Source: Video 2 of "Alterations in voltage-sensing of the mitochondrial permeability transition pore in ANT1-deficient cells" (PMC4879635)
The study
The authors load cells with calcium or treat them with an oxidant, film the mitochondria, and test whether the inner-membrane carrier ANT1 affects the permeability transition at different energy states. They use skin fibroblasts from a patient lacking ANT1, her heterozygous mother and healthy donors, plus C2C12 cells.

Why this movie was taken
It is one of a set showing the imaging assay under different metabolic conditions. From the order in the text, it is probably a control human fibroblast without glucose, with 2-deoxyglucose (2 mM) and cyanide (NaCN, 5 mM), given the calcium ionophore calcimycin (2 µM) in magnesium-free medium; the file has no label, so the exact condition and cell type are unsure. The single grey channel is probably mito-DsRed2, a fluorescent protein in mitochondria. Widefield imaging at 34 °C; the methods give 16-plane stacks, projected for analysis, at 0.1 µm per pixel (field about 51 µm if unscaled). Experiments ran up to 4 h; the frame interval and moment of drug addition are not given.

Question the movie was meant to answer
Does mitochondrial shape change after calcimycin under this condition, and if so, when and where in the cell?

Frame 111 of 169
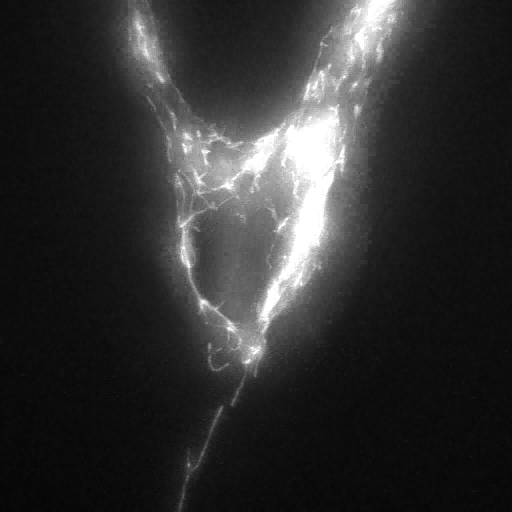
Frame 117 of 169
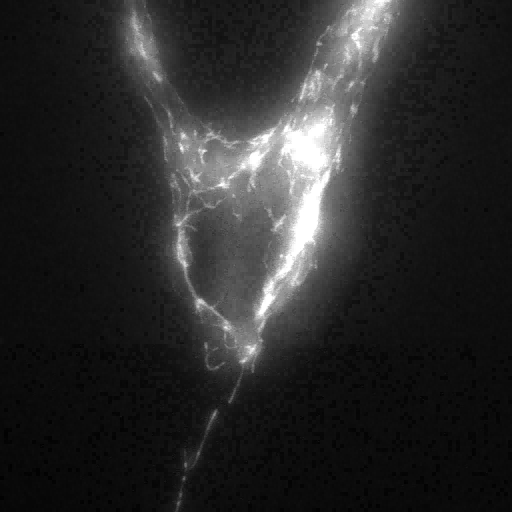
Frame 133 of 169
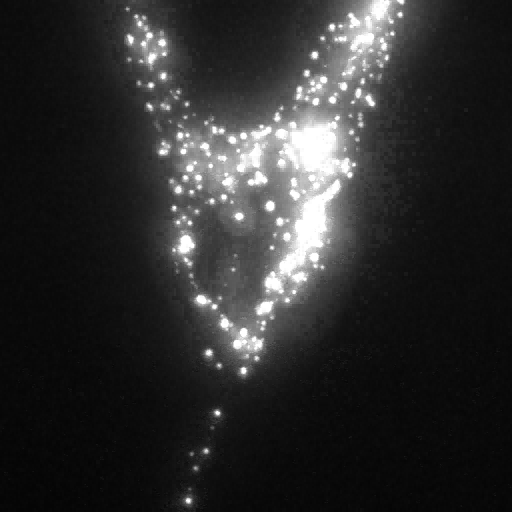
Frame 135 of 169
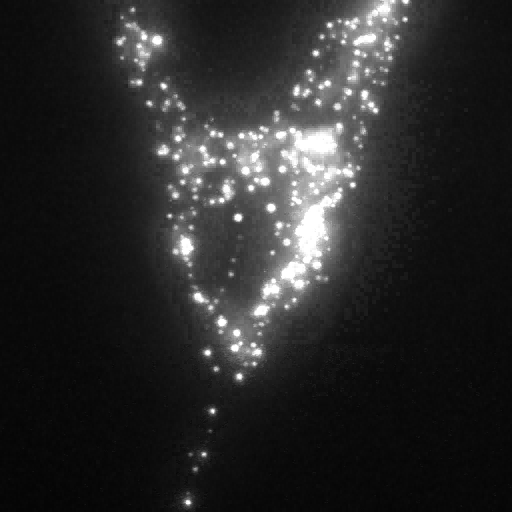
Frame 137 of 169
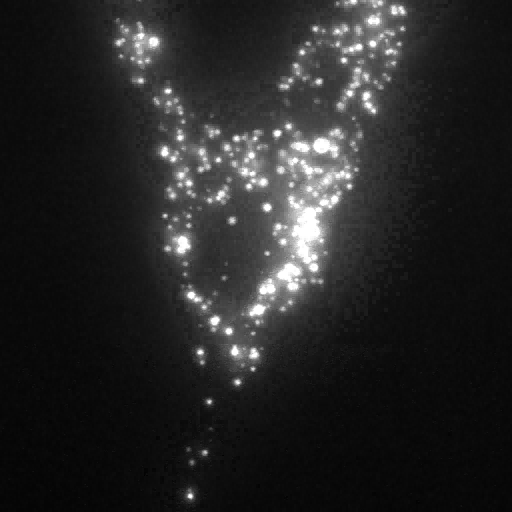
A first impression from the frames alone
The tail tubule pearls many frames before the rest of the cell rounds, and its beads predict where the spheres form. Seen: a bead holds at the kink from about frame 104, more beads appear from about 113, and they brighten in place until 130. By 133 separate spheres sit at those sites, while most of the network was still tubular at 130. Inference: pearling here is a slow precursor rather than part of one instantaneous rupture. A thin tubule has a high surface-to-volume ratio and may load calcium, lose its shape support or feel membrane tension sooner. If so, the rounding may start as a membrane-shape instability before any matrix swelling. Only one tail tubule is in view.

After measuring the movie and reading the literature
One tail mitochondrion beads before cell-wide rounding
In one calcium-overloaded skin cell, one of two thin mitochondrial pieces in the tail drew into beads about 14 movie frames before most mitochondria rounded up together; a similar tail-first lead appeared in one of three other fibroblast movies, and the cause is untested.

The cause could not be tested: the movies contain no light-only control, no calcium, potential or volume signal, and no drug that blocks the transition. What can be checked is order in time, and there the picture is mixed.

The movie shows a fibroblast whose mitochondria stay threadlike for some 130 frames and then become spheres almost together. One of the two thin fragments in its tail begins earlier. It is smooth until about frame 107; its tip becomes a bulb from about 112, beads show by 113-116, and separate spheres by 131-132. Variation of brightness along it climbs from at most 0.23 to 0.62 at frame 124, before clipping. A roundness measure crosses 20% at frame 117 there and at 130-131 in six other regions. Of 242 spheres elsewhere, 215 begin at 131-133.

Several measurements count against the stronger claim. Half-way rounding comes at 131 in the tail and 131-132 elsewhere, so only the onset leads. The neighbouring tail fragment, just as thin, rounds at 133, after the body. The kink spot at 104 overlaps a side branch visible since about frame 75. Beads at 130 match later spheres (p=0.04), but beads at 116 do not (p=0.35): some fade while another grows, and two spheres have no precursor. A right-arm tubule also carries an early bead that the region measure misses, so haze may hide more.

Among three other comparable fibroblasts, one repeats: with H2O2 the tail beads at 51-61 and the body rounds at 67-68. With calcimycin and glucose the lead is a few frames at most, in one tail; with the uncoupler there is none. That is 2 of 4 movies in all, and 1 of 3 with calcimycin.

The most economical reading is that mitochondria differ in when they lose their shape, and one isolated tubule happened to bead first. Calcium-driven pearling is known. The nearest paper I opened reports beading of red-labelled fibroblast mitochondria under light, mostly peripheral; without a light-only control it remains a serious rival. Local swelling of that one mitochondrion is another. What is left as new is only the order, tail beading and then whole-cell rounding.

The source paper scores a sudden whole-field change; the passages, Figure 1 and supplement text I read mention no local precursor. Figure 5, for the H2O2 repeat, was not viewed. I rate this a real but modest case of a known kind.

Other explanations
Not exclusive; probabilities are judgement.
1. Light-driven pearling of red-labelled fibroblast mitochondria as main driver (about 30%). For: fibroblast-specific, red dyes, mostly peripheral. Against: there it followed restricted fission and formed in seconds to tens of seconds of exposure; here over 100 frames pass first. No light-only control is supplied.
2. Early beading elsewhere, partly hidden by haze (about 35% for a partial version). For: right-arm bead from about 118-121, hook end spots by 124, two base sites from 125-126; the region index misses the right arm. Against: resolvable thin tubules on the left side, bridge and left arm stay near-smooth until about 130.
3. Local swelling of one mitochondrion, i.e. an early limited permeability transition, instead of tension-driven beading: not separable, about equally likely.
4. Ordinary fission or end retraction (about 20% contribution). For: the gap from about frame 30-34 and later retraction of its end (a check and the supplied frames). Against as full account: several beads at once with connecting necks.
5. Focus, compression or display artefact as the whole cause (under 5%): the brightness cycle does not track the steady bead growth.

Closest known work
Nearest: PMC11853634 (opened in passages): fibroblast-specific pearl-necklace mitochondria from phototoxicity, mostly peripheral, around the nucleus in severe cases, reversible, membranes intact. Same: red-labelled fibroblasts, beads, periphery first. Differs: restricted fission, no ionophore, no later cell-wide rounding. Left as new: only the order, one tail mitochondrion beading and then the whole cell rounding.
PMC13627768 (opened in passages): review; pearling as a Rayleigh-Plateau-type instability, calcium influx inducing it within seconds independent of fission machinery; warns beads alone do not prove pearling. The primary Landoni and Sturm papers were not read.
PMC5762872 (opened in passages): CCCP-treated mitochondria shorten to spheroids without fission, with an end or middle expanding; no tail-first order in the passages read.
PMC9410301 (abstract only): H2O2-induced calcium-dependent constrictions in a fungus.
PMC2680654 (abstract only): mitochondria differ by region within a cell.

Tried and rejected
First blob script failed on a library argument, rewritten. Rejected: a kink bead firmly starting at 104; a rule for all tail mitochondria; early prediction of sphere sites; mass conservation. The roundness value for the upper tail fragment (20% at 118) favours early beading but was set aside because its padded window includes the lower tubule's bulb; direct views were used. Its own sphere was not separated from the 242 non-tail sites. Bead spacing was not compared with constant-volume pearling: diameter near the optical limit, compressed video. A check returned nothing relevant.

